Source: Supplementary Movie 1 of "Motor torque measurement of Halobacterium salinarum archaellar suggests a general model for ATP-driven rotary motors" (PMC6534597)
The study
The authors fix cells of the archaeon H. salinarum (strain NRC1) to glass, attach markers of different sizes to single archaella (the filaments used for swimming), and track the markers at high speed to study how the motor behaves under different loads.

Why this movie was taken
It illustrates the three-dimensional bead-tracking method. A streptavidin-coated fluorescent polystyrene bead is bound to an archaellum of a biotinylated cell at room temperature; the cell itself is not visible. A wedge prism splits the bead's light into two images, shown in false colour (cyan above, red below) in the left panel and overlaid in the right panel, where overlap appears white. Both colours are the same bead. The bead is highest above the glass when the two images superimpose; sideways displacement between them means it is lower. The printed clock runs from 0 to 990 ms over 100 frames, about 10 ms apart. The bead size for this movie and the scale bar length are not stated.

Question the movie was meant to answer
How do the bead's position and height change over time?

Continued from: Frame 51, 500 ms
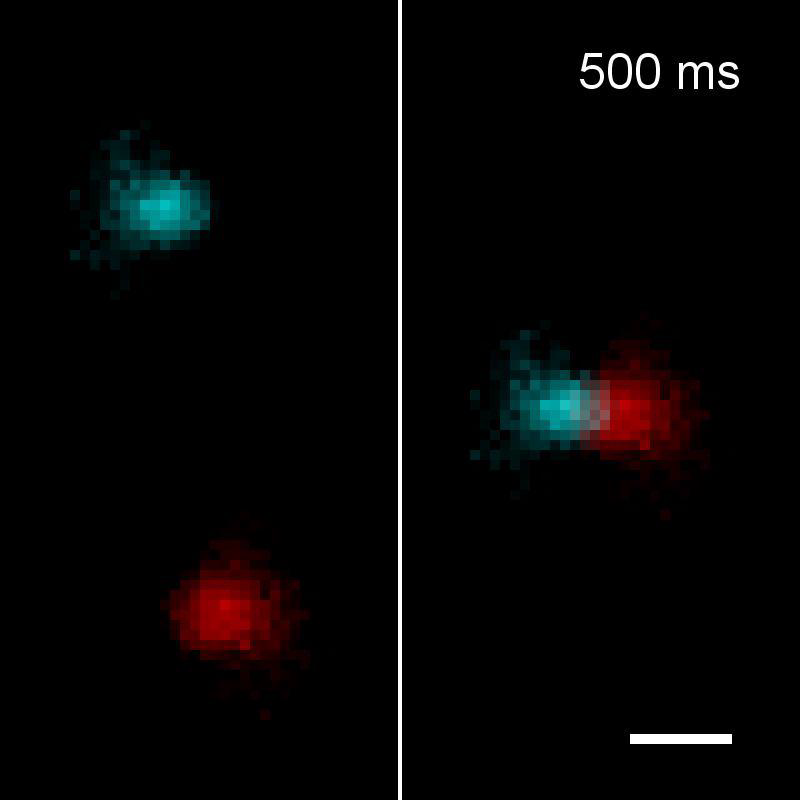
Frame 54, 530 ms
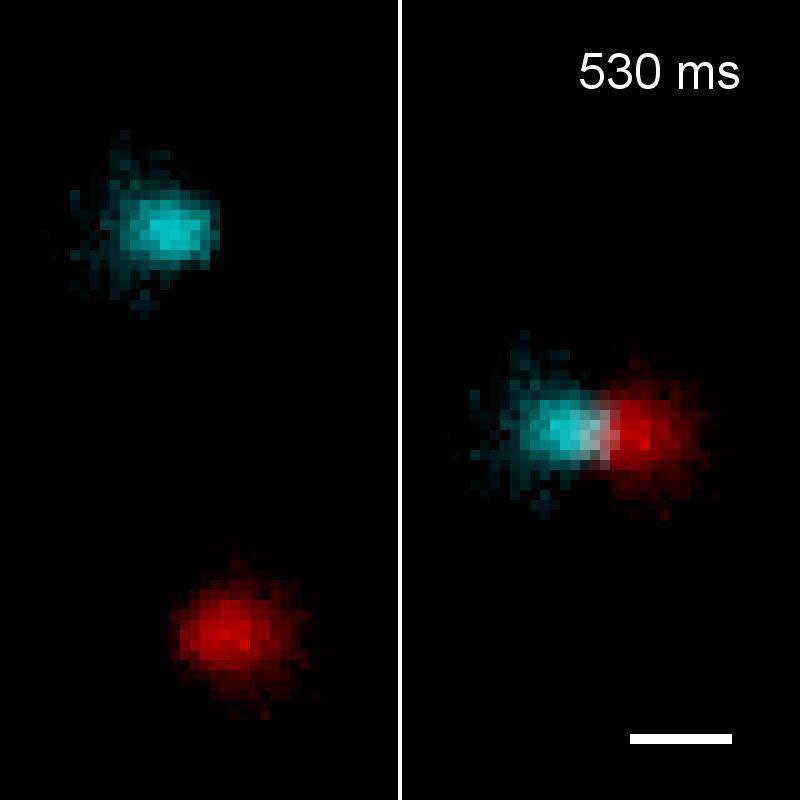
The archaellum is still carrying its bead through the low part of its path, and lift is only just beginning, if at all. Both images move together by about a quarter of the bead's apparent diameter, again mainly perpendicular to the gap between them. They brighten and their overlap strengthens, but the gap narrows too little to count as a clear rise.

The lateral travel is spread over all three intervals, slightly slower than in the previous 30 ms, with no jump, long dwell or reversal. That suits a motor turning steadily against drag, although filament flexibility would smooth out brief steps.

This low stretch has now lasted about 60 ms, compared with roughly 50 ms the first time. Ascent was already under way about 40 ms after the first brightening at 210 ms, so this turn may run slightly longer than 0.3 s. Uneven drag near the glass or thermal bending could account for such a small difference. A renewed ascent is still needed.

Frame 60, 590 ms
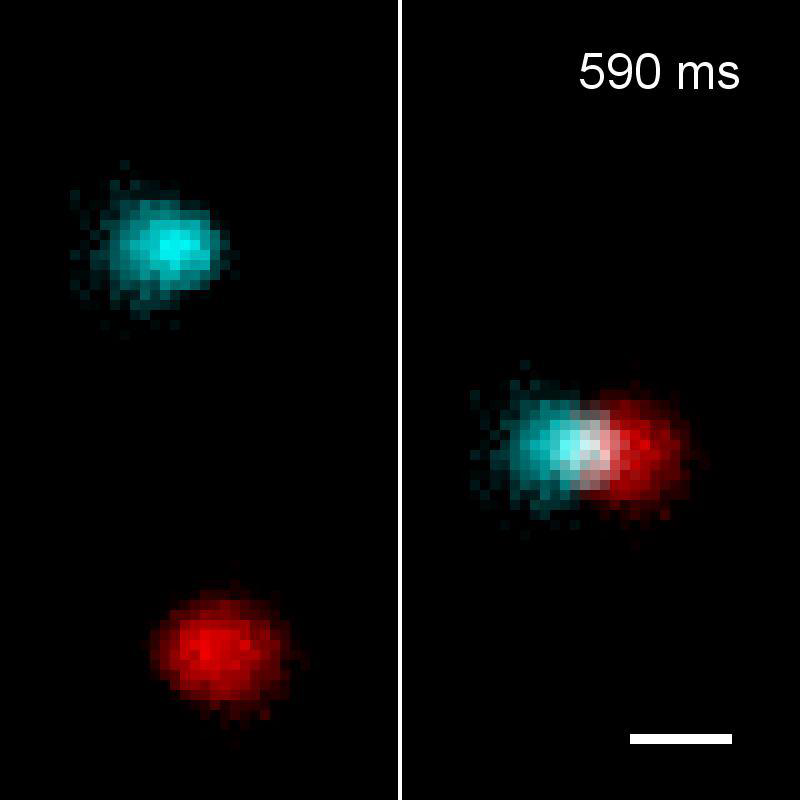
The archaellum has nearly stalled partway through its turn and then begun lifting its bead again. The bead moves sideways and rises slightly until 550 ms, then hardly changes position or height for about 30 ms. By 590 ms both images have brightened and tightened and their overlap has widened, with the gap about a quarter narrower than at 530 ms. Most of that rise comes in the last 10 ms, so a single frame supports the renewed ascent.

With drag dominating, a near-standstill means the driving torque fell or something resisted it. A brief motor dwell, contact or stronger drag near the glass, or opposing thermal bending could each do this. One dwell cannot establish the stepping reported for this motor elsewhere.

The bead reached a comparable stage of ascent at about 250 ms, so this turn took roughly 0.34 s, slower than the 0.3 s I estimated; the dwell could account for most of the delay. A further rise would confirm a second ascent.

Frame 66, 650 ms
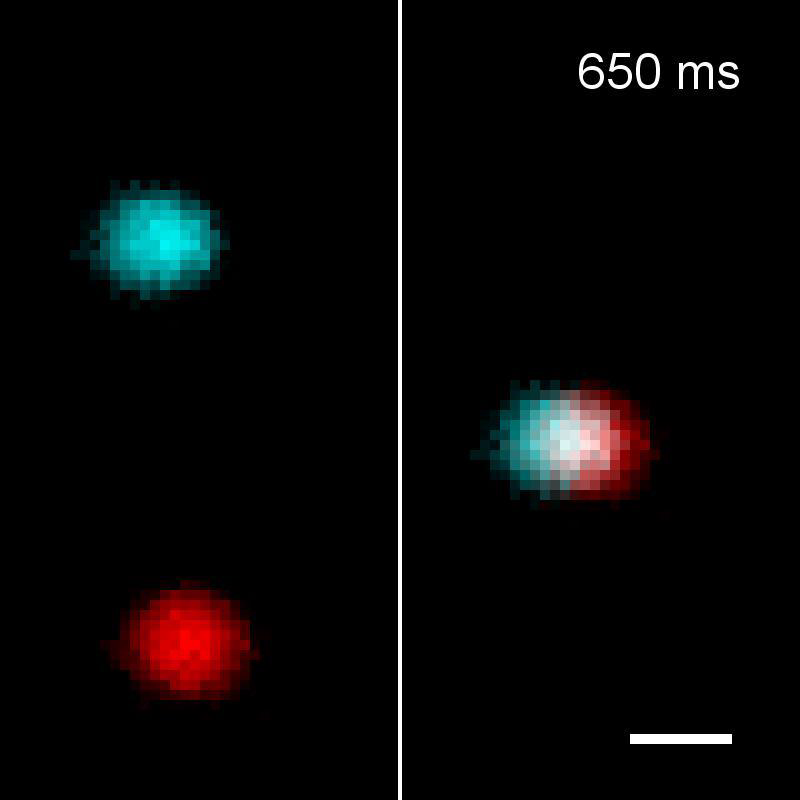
The archaellum is now clearly lifting its bead on a second ascent, so the rise that rested on a single frame at 590 ms was real and the motor, or whatever held it, has recovered from the near-stall. The gap between the two prism images roughly halves in 60 ms, their overlap widens, and both become more compact as the bead rises.

Sideways, the bead drifts only slightly until 630 ms, then turns back and moves diagonally by about a sixth of its diameter while still rising. The first ascent showed a similar turnaround near 270 ms. Its return at the same stage confirms it as an edge of the projected orbit more than chance thermal bending.

The two turnarounds are about 0.36 s apart and the two early-ascent stages about 0.34 s, so this turn probably ran near 3 per second, with the dwell included. Coupled lateral and vertical repetition on a loop that has already closed once favours rotation over a simple swing.

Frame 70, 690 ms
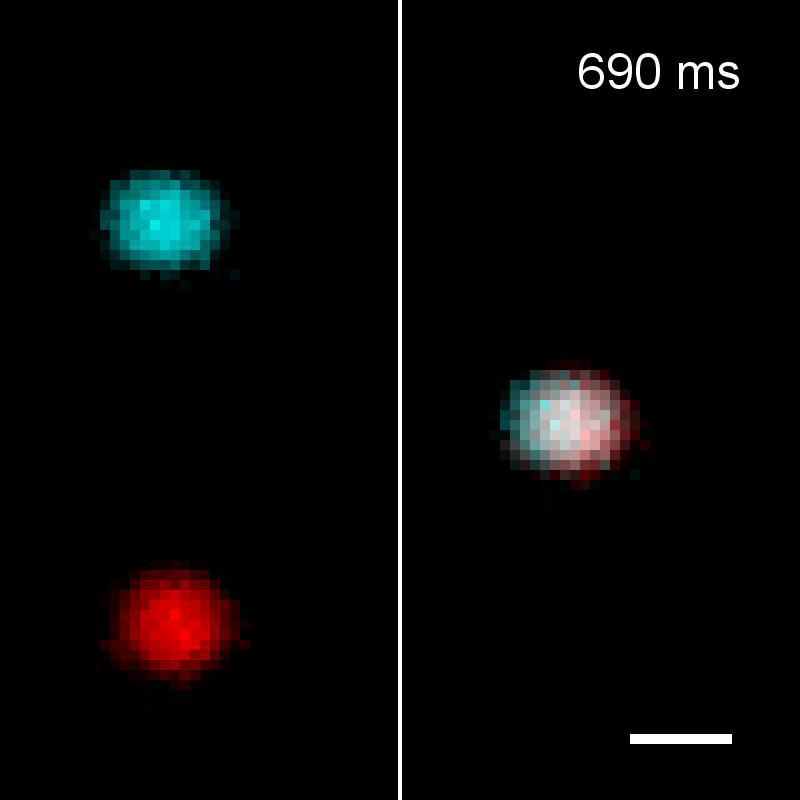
The archaellum hesitates, then carries its bead quickly to the top of the path and closes a second loop. From 650 to 670 ms the bead hardly moves sideways and rises only slightly. It then speeds up, with the largest advance between 680 and 690 ms. Over the whole interval the gap between the two prism images narrows by more than half, while both shift together by about a sixth of the bead's diameter, mainly perpendicular to that gap.

The first ascent took the same direction of travel at the same stage, around 300-330 ms, but without a clear hesitation. The slow stretch is therefore probably not a fixed obstacle in the orbit. A brief motor dwell or thermal bending opposing rotation could cause it, and 20 ms is too short to separate them.

By 690 ms the bead is back where it was at 0 ms and again at about 310 ms, and the gap is as small as at the first top. Two closed loops in 0.69 s average about 2.9 turns per second. The second took about 0.38 s against 0.31 s for the first, and the slow stretches at 550-580 and 650-670 ms account for much of the difference.

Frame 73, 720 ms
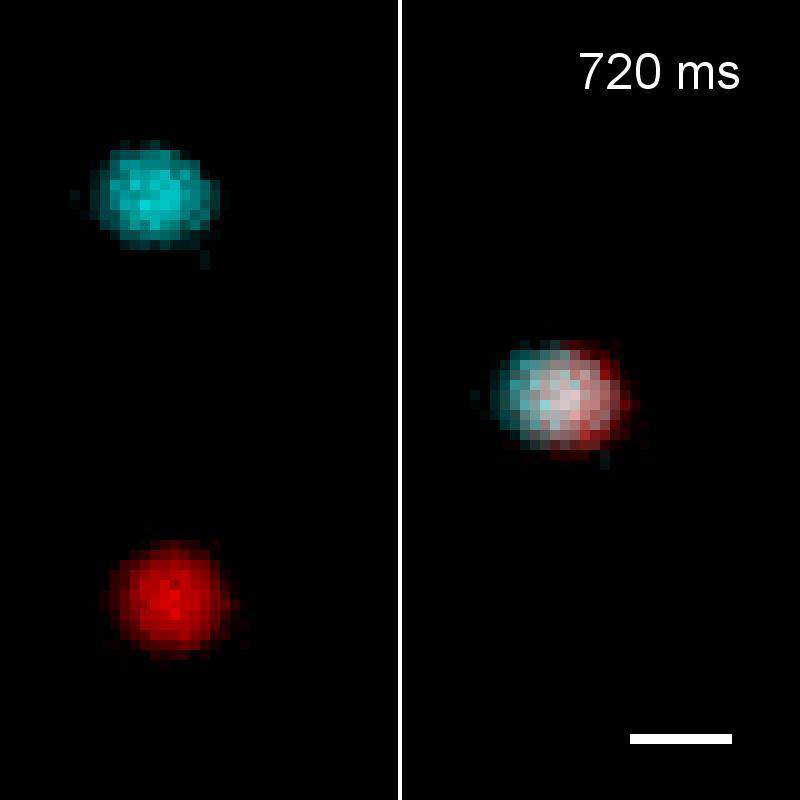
The archaellum has carried its bead over the top of the tilted orbit and is now moving it mainly parallel to the glass, probably with the next descent just starting. The gap between the two prism images stops narrowing after 690 ms and is slightly wider by 720 ms, when both images also dim. The change is small, but it matches what preceded the clear descent after 360 ms. Both images meanwhile shift together by about a fifth of the bead's diameter, the same direction and distance as at the first top.

The bead advances little in the first 10 ms and then speeds up, much as it did after 330 ms, so projection of the orbit or a brief motor slowing could explain it.

If the top was near 690-700 ms, successive tops are about 0.36 s apart, or roughly 2.8 turns per second. My earlier 0.3 s estimate was too short for this turn. Low to top took about 0.2 s rather than 0.15 s, which the near-stall and later hesitation could largely explain.

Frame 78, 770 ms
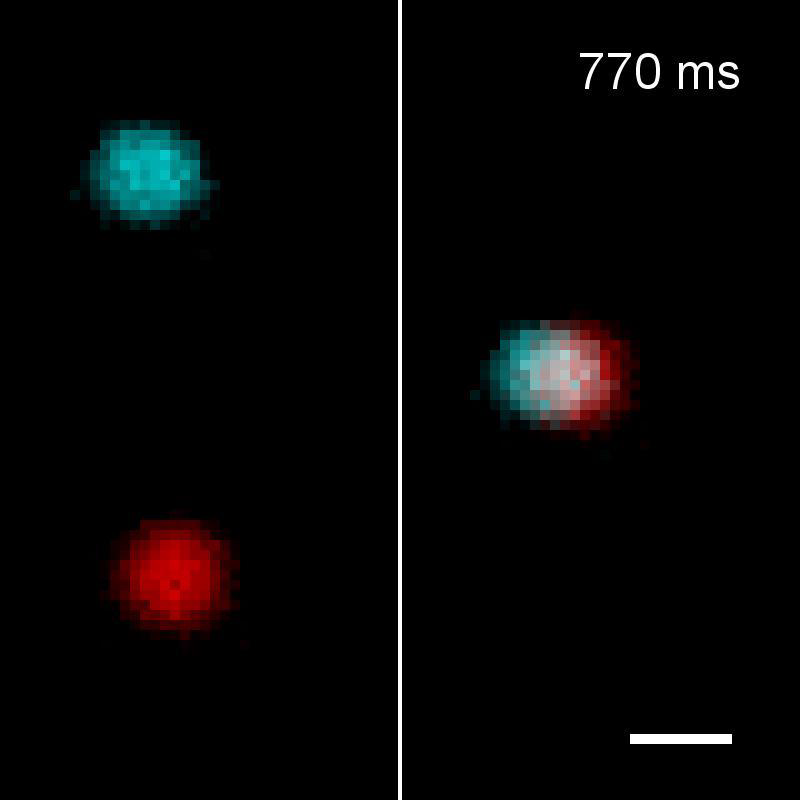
The archaellum nearly stalls just past the top of its orbit, then resumes and carries its bead down toward the glass. From 720 to 740 ms the bead hardly changes position or height. Between 740 and 760 ms both prism images shift together and the gap between them widens, before lateral travel slows again by 770 ms. Overall the gap grows by about half and the bead travels roughly a fifth of its diameter. The descent I suspected at 720 ms is therefore real, placing the second top near 690-700 ms and supporting about 0.36 s per turn.

After the first top, descent also picked up only some 20 ms past this stage, but without so clear a standstill. A short motor dwell, or thermal bending that briefly cancels rotation, could explain the stall. Slow stretches near 550, 650 and 720 ms are unevenly spaced, so they do not yet establish a fixed motor step.

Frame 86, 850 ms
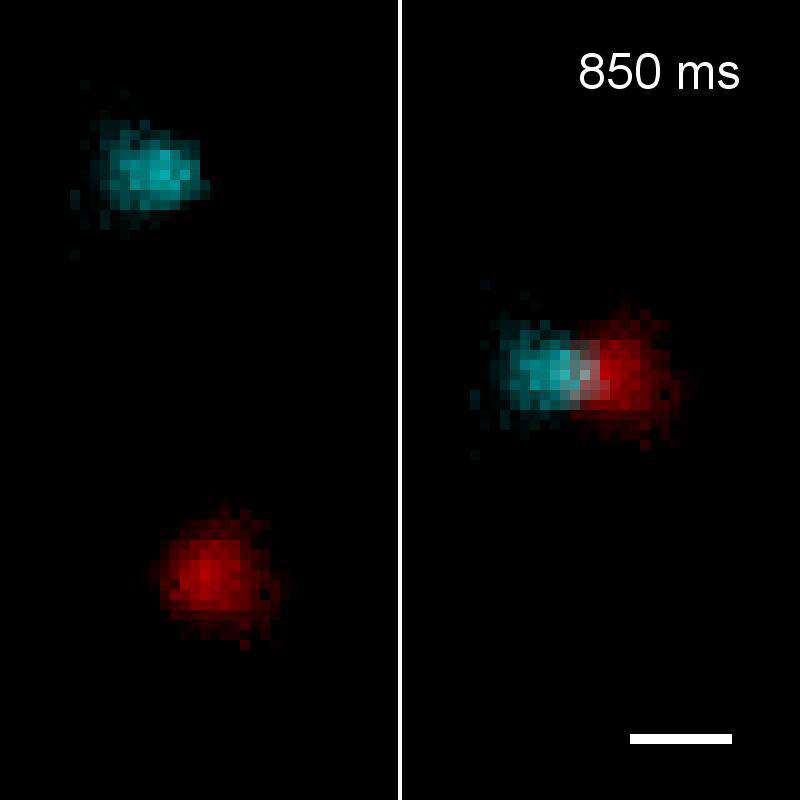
The archaellum is carrying its bead down toward the glass without another stall, while the sideways travel reverses, as expected at the edge of a tilted orbit. The gap between the two prism images more than doubles in 80 ms, and only a narrow overlap remains as both images dim and fan out. Perpendicular to that gap, the bead moves about a tenth of its diameter one way until 810-820 ms, then returns by as much by 850 ms.

The bead turned around in the same way on the earlier descents, near 100 and 430 ms, and on the opposite side during both ascents, near 270 and 630 ms. Reversals on the rising and falling sides mean that sideways motion and height are out of step, which fits a loop and counts against a simple back-and-forth swing; an elliptical wobble would have to be driven to repeat so regularly.

The bead reached the same position and height near 450 ms, about 0.40 s earlier, so the motor has slowed to about 2.5 turns per second over this stretch, which includes the slow passages at 550-580, 650-670 and 720-740 ms.

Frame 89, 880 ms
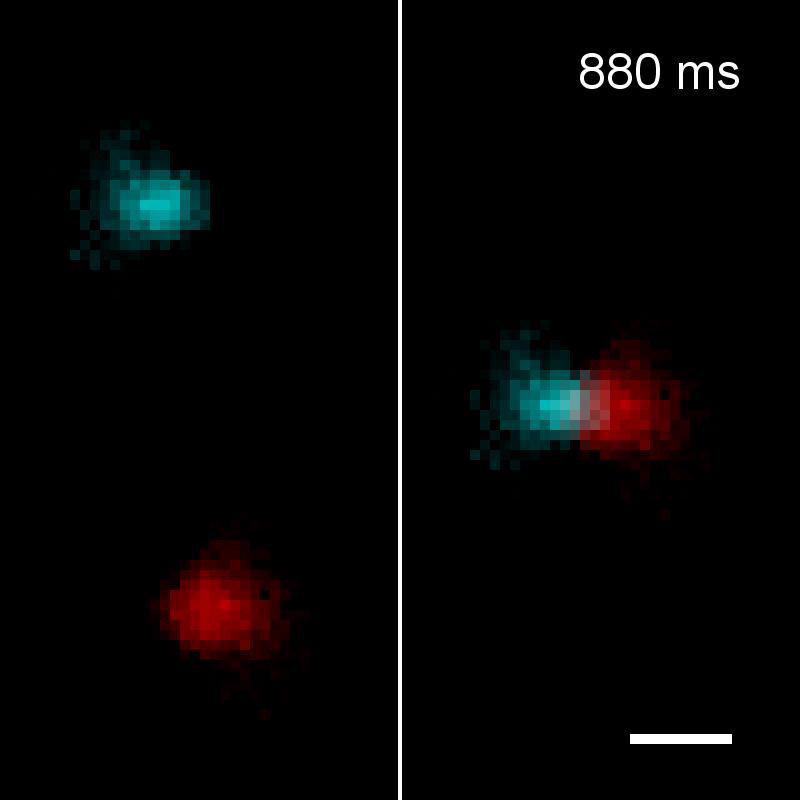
The archaellum has stopped lowering its bead and is carrying it nearly parallel to the glass, as expected when a rotating filament enters the low part of its tilted orbit for a third time. The gap between the two prism images stays almost constant over 30 ms, while both shift together by about a third of the bead's apparent diameter, perpendicular to that gap. By 880 ms both also have brighter, tighter cores, but the bead has not clearly begun to rise.

The bead speeds up: about half the travel falls in the last 10 ms. With drag dominating, the filament must really have moved faster there, but one interval cannot separate a motor step from thermal bending adding to rotation.

The bead covered a similar distance and brightened alike at 500 ms, about 0.38 s earlier. The motor thus probably still turns at roughly 2.6 per second, somewhat slower than in the first loop. A third ascent would confirm this low point.

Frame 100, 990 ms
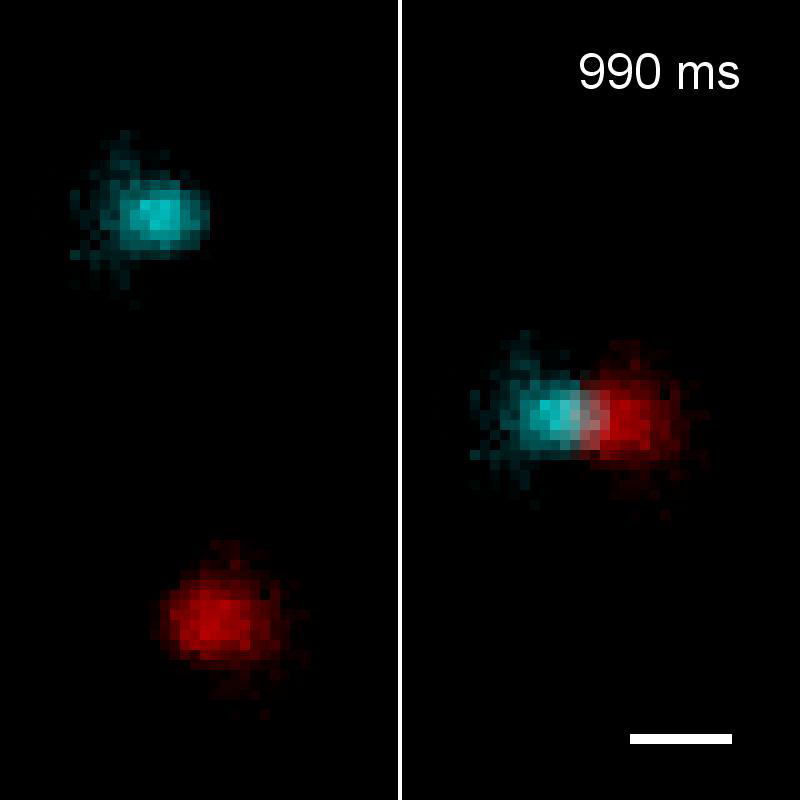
The archaellum slows almost to a halt low in its third loop, so the ascent I expected after 880 ms does not come before the movie ends. The bead travels on by roughly a sixth of its diameter until about 930 ms, hardly moves until 950 ms, then slips back by about half that distance. The gap between the prism images changes little throughout, so the bead remains low.

From a similar stage at 500 ms, the bead was clearly rising within 90 ms. This halt falls about a sixteenth of a turn before the place where the bead stalled at 550-580 ms, and the second loop passed this place without stopping. The two halts therefore share the low part of the orbit but not one exact angle, which suits drag or contact near the glass at least as well as a preferred motor dwell angle. The slip back covers only about 10 degrees of the loop. It could be thermal or elastic recoil of the filament and does not require a motor reversal, although the movie ends too soon to exclude one.

The 2.6 turns per second holds for the preceding loop, not this one. Overall, the bead completes two loops in 0.69 s, just under 3 per second with uneven speed, goes nearly two-thirds of the way round a third, then pauses for an unknown length of time.

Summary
The archaellum of *Halobacterium salinarum* is a helical filament thought to be rotated by the ATPase FlaI (now also called ArlI). The cell is fixed to glass, so a working motor carries the bead around the filament's axis against viscous drag. The bead was near the top of its path at 0 ms, dropped to a low stretch at 160–210 ms, rose to a top near 330–340 ms, fell to a second low stretch from about 470 to 580 ms, and topped again near 690–700 ms. It was low again by 870–880 ms, halted at 930–950 ms and slipped back slightly before the end.

The bead returned to its starting position and height at about 310–320 ms and again at about 690 ms. It crossed the bottom of the path in one direction and the top in the other. Together these show two closed loops in the same sense, the first lasting about 0.31 s and the second about 0.38 s, on average just under 3 turns per second. Motor-driven rotation is the best explanation, although motor activity was not tested directly.

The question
The movie answers the question clearly in relative terms, but only partly in physical units. The bead circles a tilted loop, so its height and sideways position change out of step. It is high at 0, 310–340 and 690 ms, where the images largely overlap, and low at 190, 510 and 990 ms, where little overlap remains. At 230 ms, rising, it has the same height as at 460–470 ms, descending, yet lies about half a bead diameter to the side; this separates a loop from simple up-and-down motion. Brightness is not a clean height cue, because at the same height the bead is much brighter on the rising side than on the descending side. Without a height calibration, scale length or bead size, I cannot give distances, torque or load. The images never fully superimpose.

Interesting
The bead nearly stopped low in the orbit twice (550–580 and 930–950 ms), about a sixteenth of a turn apart, and had slowed low in the first loop too (170–200 ms). Surface drag or contact may hold it there, or the motor may dwell. Other work reported 36–60 degree steps in this motor [PMC8978795], but the slow stretches here do not fall at the same angles from loop to loop. Long, faster recordings of bead angle, with filaments farther from the glass, could separate these.

The turning speed is uneven: the first loop took 0.31 s, the second 0.38 s, and the third halted. The torque of this motor has been reported as about 160 pN nm whatever the load [PMC8978795]; if so, changing drag or thermal bending would be a likelier cause than fluctuating torque. My confidence in uneven motion is high, in any one cause low. Compare bead sizes and ATP-depleted or motor-deficient cells.

The archaellum retraced nearly the same orbit in one sense, with no reversal beyond the final slip of about 10 degrees. The loaded filament and its attachment may therefore be stiff enough to transmit rotation with little wandering. My confidence is moderate, from two loops. This motor is known to turn both ways [PMC8978795]; the movie is too short to judge switching. Measuring orbit scatter in stalled and turning filaments would test stiffness; longer recordings with and without chemotaxis proteins would test switching.

